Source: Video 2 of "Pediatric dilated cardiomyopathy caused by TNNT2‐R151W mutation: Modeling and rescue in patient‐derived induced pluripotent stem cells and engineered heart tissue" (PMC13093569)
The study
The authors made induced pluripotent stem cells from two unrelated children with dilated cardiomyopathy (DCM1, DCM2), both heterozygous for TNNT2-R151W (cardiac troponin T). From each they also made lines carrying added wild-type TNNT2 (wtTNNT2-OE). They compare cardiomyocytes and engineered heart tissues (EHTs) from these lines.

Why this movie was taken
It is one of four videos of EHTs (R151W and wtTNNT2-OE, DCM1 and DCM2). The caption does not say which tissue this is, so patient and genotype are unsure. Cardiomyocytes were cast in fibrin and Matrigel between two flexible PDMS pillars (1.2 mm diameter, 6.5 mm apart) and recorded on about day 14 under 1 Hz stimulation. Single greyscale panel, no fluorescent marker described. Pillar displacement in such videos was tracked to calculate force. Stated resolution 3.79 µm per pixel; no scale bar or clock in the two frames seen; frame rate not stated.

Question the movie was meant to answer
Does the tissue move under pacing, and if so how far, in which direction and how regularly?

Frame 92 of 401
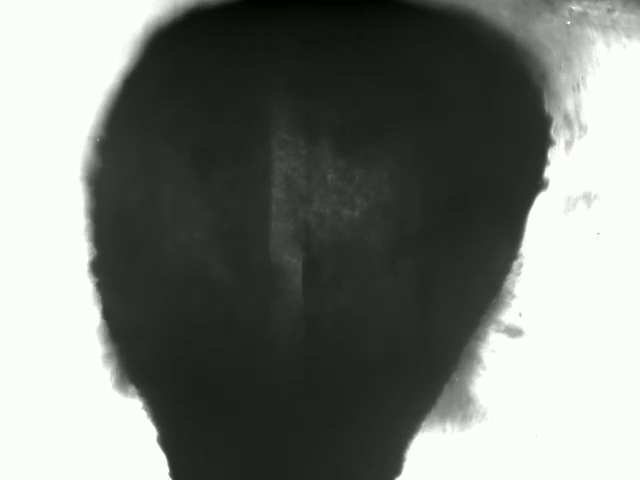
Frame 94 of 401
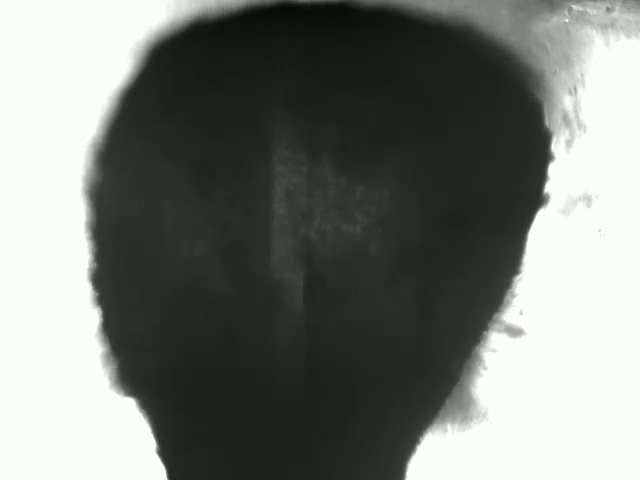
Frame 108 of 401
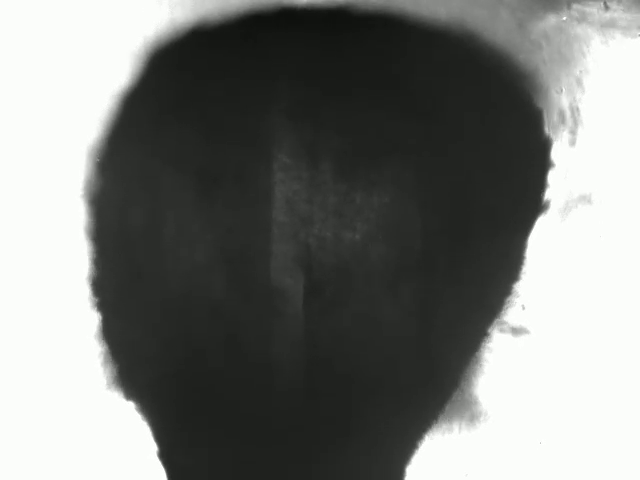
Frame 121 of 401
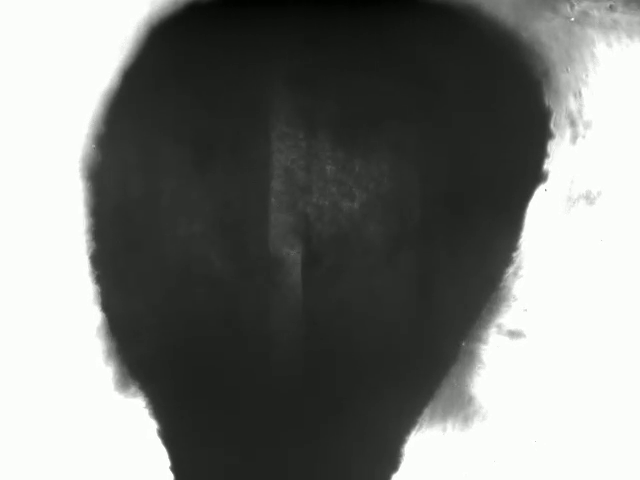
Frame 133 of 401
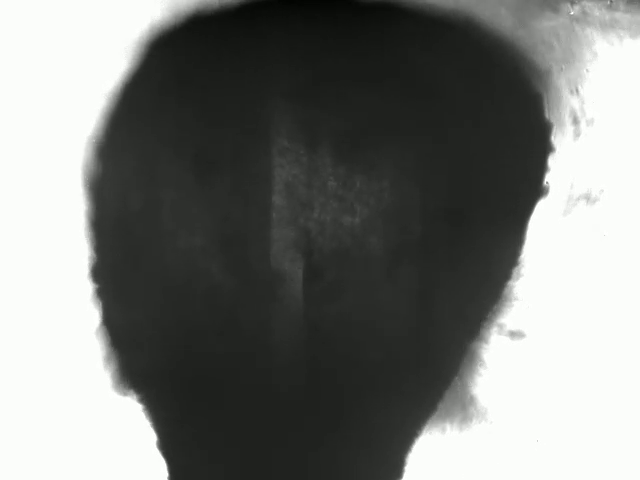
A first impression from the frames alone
Fringe material creeps toward the neck with each beat, while the contracting body returns to the same place. Seen: compared at the same resting phase (frames 81, 121, 161, 241, 321, 401), the bright speck lies progressively further toward the neck. It gains very roughly 6% of bulb width in total, or about 0.8% per beat. From 241 to 401 the darker speck in the foot moves by a similar amount, about 3% of bulb width. Over the same period the body's shoulder and texture return to one resting position, and the foot's outer edge shifts far less than the specks. The earlier notes described the speck as settling back after each beat and missed this residual advance. Inference: symmetrical pulling on an elastic fringe would return it each time, so something rectifies the motion. Candidates are plastic slip of cell-poor matrix, particles carried over the fringe surface by beat-driven steady flow, or unrelated medium drift. The movement is too quick for cell migration if 40 frames is about one second. It matters because the tissue may reshape or strip its soft margin within seconds.

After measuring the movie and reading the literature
Loose debris drifts past a beating heart tissue
Beside one lab-grown heart tissue beating at 1 Hz, two small specks end each beat about 14 micrometres further along while the outline of the soft edge stays put, which fits loose particles carried by the liquid better than creep of the tissue edge, although nothing was recorded with the beat off.

What cannot be tested comes first. No movie has the beat off, and nothing marks gel apart from medium, so the cause of the motion stays open.

What is seen holds up for two of two named specks in one tissue. At matched rest phase the bright speck advances 3.67 +/- 0.02 px per beat in eight of eight steps, and gives the same slope at ten of ten rest phases. The foot speck advances 3.4-4.3 px per beat, depending on the frames used. The body swings about 50 px and returns to within 0.35 px. Taking 40 frames as one second, this is about 14 um/s. One weakness is that continuous tracking through contraction mostly fails: an optimal tracker linked none of eight beats, and an earlier one linked one. That one beat looks like a single object by eye. Identity therefore rests on the very regular matched-phase series.

The reading that fringe material creeps is not well supported. The foot and body borders stay in place while the specks pass, the path turns outward from the body, and the rate does not slow. Loose pieces elsewhere in the same medium drift at similar or higher speeds in different directions. Particles in the liquid, in front of or behind the fringe, are the simplest account. Against this, the bright speck follows the tissue in the quiet phase and makes its net advance during the beat; a free particle does so too, so the test is ambiguous. Matrix creep keeps some weight.

The driver is unknown. Beat-driven streaming is large enough by a rough estimate (inference). In Video S1, however, one clear particle drifts 7.5 px per 40 frames beside a tissue that strokes only about 5-6 px. My earlier figure of 0.2 px for S1 was a measuring error. S1 is thus a weak-beat comparison with one particle; it argues against stroke-driven flow as the whole cause but does not settle it. S3 and S4 have too few particles.

Part of the reader's concern has a basis: one flank lump loses about half its darkness, and the upper-right fringe loses about a third of its area. Loose debris leaves, while the broad foot keeps its area.

The paper reports pillar displacement and force, and nothing about debris or flow in the passages, Figure 5 or supplement captions read. Net drift near oscillating bodies is known physics. The motion is real but probably ordinary.

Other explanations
1. Beat-driven steady streaming as the main driver (about 35%). For: net advance accrues during the beat; a rough estimate U^2/(omega R) gives tens of um/s (inference). Against: S1 tissue strokes only about 5-6 px, an eighth of this movie, yet its one clear particle drifts faster (7.5 against 3.9 px); streaming that grows with stroke squared should be far weaker there (inference, n = 1 particle, different tissue). 2. Background flow such as heating, disturbance or settling (about 40%). For: S1 speed. Against: S1 does beat and its particle oscillates about 1 px with phase, so it is not a still control; directions differ from place to place. 3. Plastic slip or creep of soft matrix (about 20%). For: quiet-phase co-motion; some flank texture moves 2-3 px/beat in some beats. Against: fixed outlines, constant rate, outward path. 4. Different particles in different beats, tracking error, stage drift (about 5%). For: failed through-beat tracking. Against: 8 of 8 regular steps at 10 of 10 phases, neck patches 0 px. 5. Shedding, seen in addition: one flank lump thins and breaks up, integrated darkness 64.7k to 30.5k, frames 6-206; upper-right fringe area 1981 to 1274 px; foot area unchanged at 2220-2283 px.

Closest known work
Nearest opened: PMC6316184 (passages), steady streaming around a vibrating micro-pillar: zero-mean oscillation gives net particle drift; differs in 1000 Hz, 4 um amplitude, no tissue. Not opened, search text only: PMC10191390 (theory, cylinders in oscillating flow), PMC12004430 (iPSC-cardiomyocyte membrane giving pulsatile flow), PMC3197640 (fibrin EHT with video readout). Left as new: only an instance of debris drifting beside a pillar EHT, cause untested; my few searches found no report of it.

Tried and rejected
Correction: my first report said the S1 body moves only 0.2 px. That was wrong; the phase-correlation region locked on to a fixed pattern. Kymographs and a bounded correlation show about 4-6.5 px in most body blocks, so S1 is a weak-beat comparison, not a no-beat control. S3 and S4 strokes from a check were not rechecked and are not relied on. Trackers that lost the specks: checks. Medium-particle script with no output, rerun. Flank patch correlation unreliable. Quiet-phase speed could not separate steady from beat-driven drift.

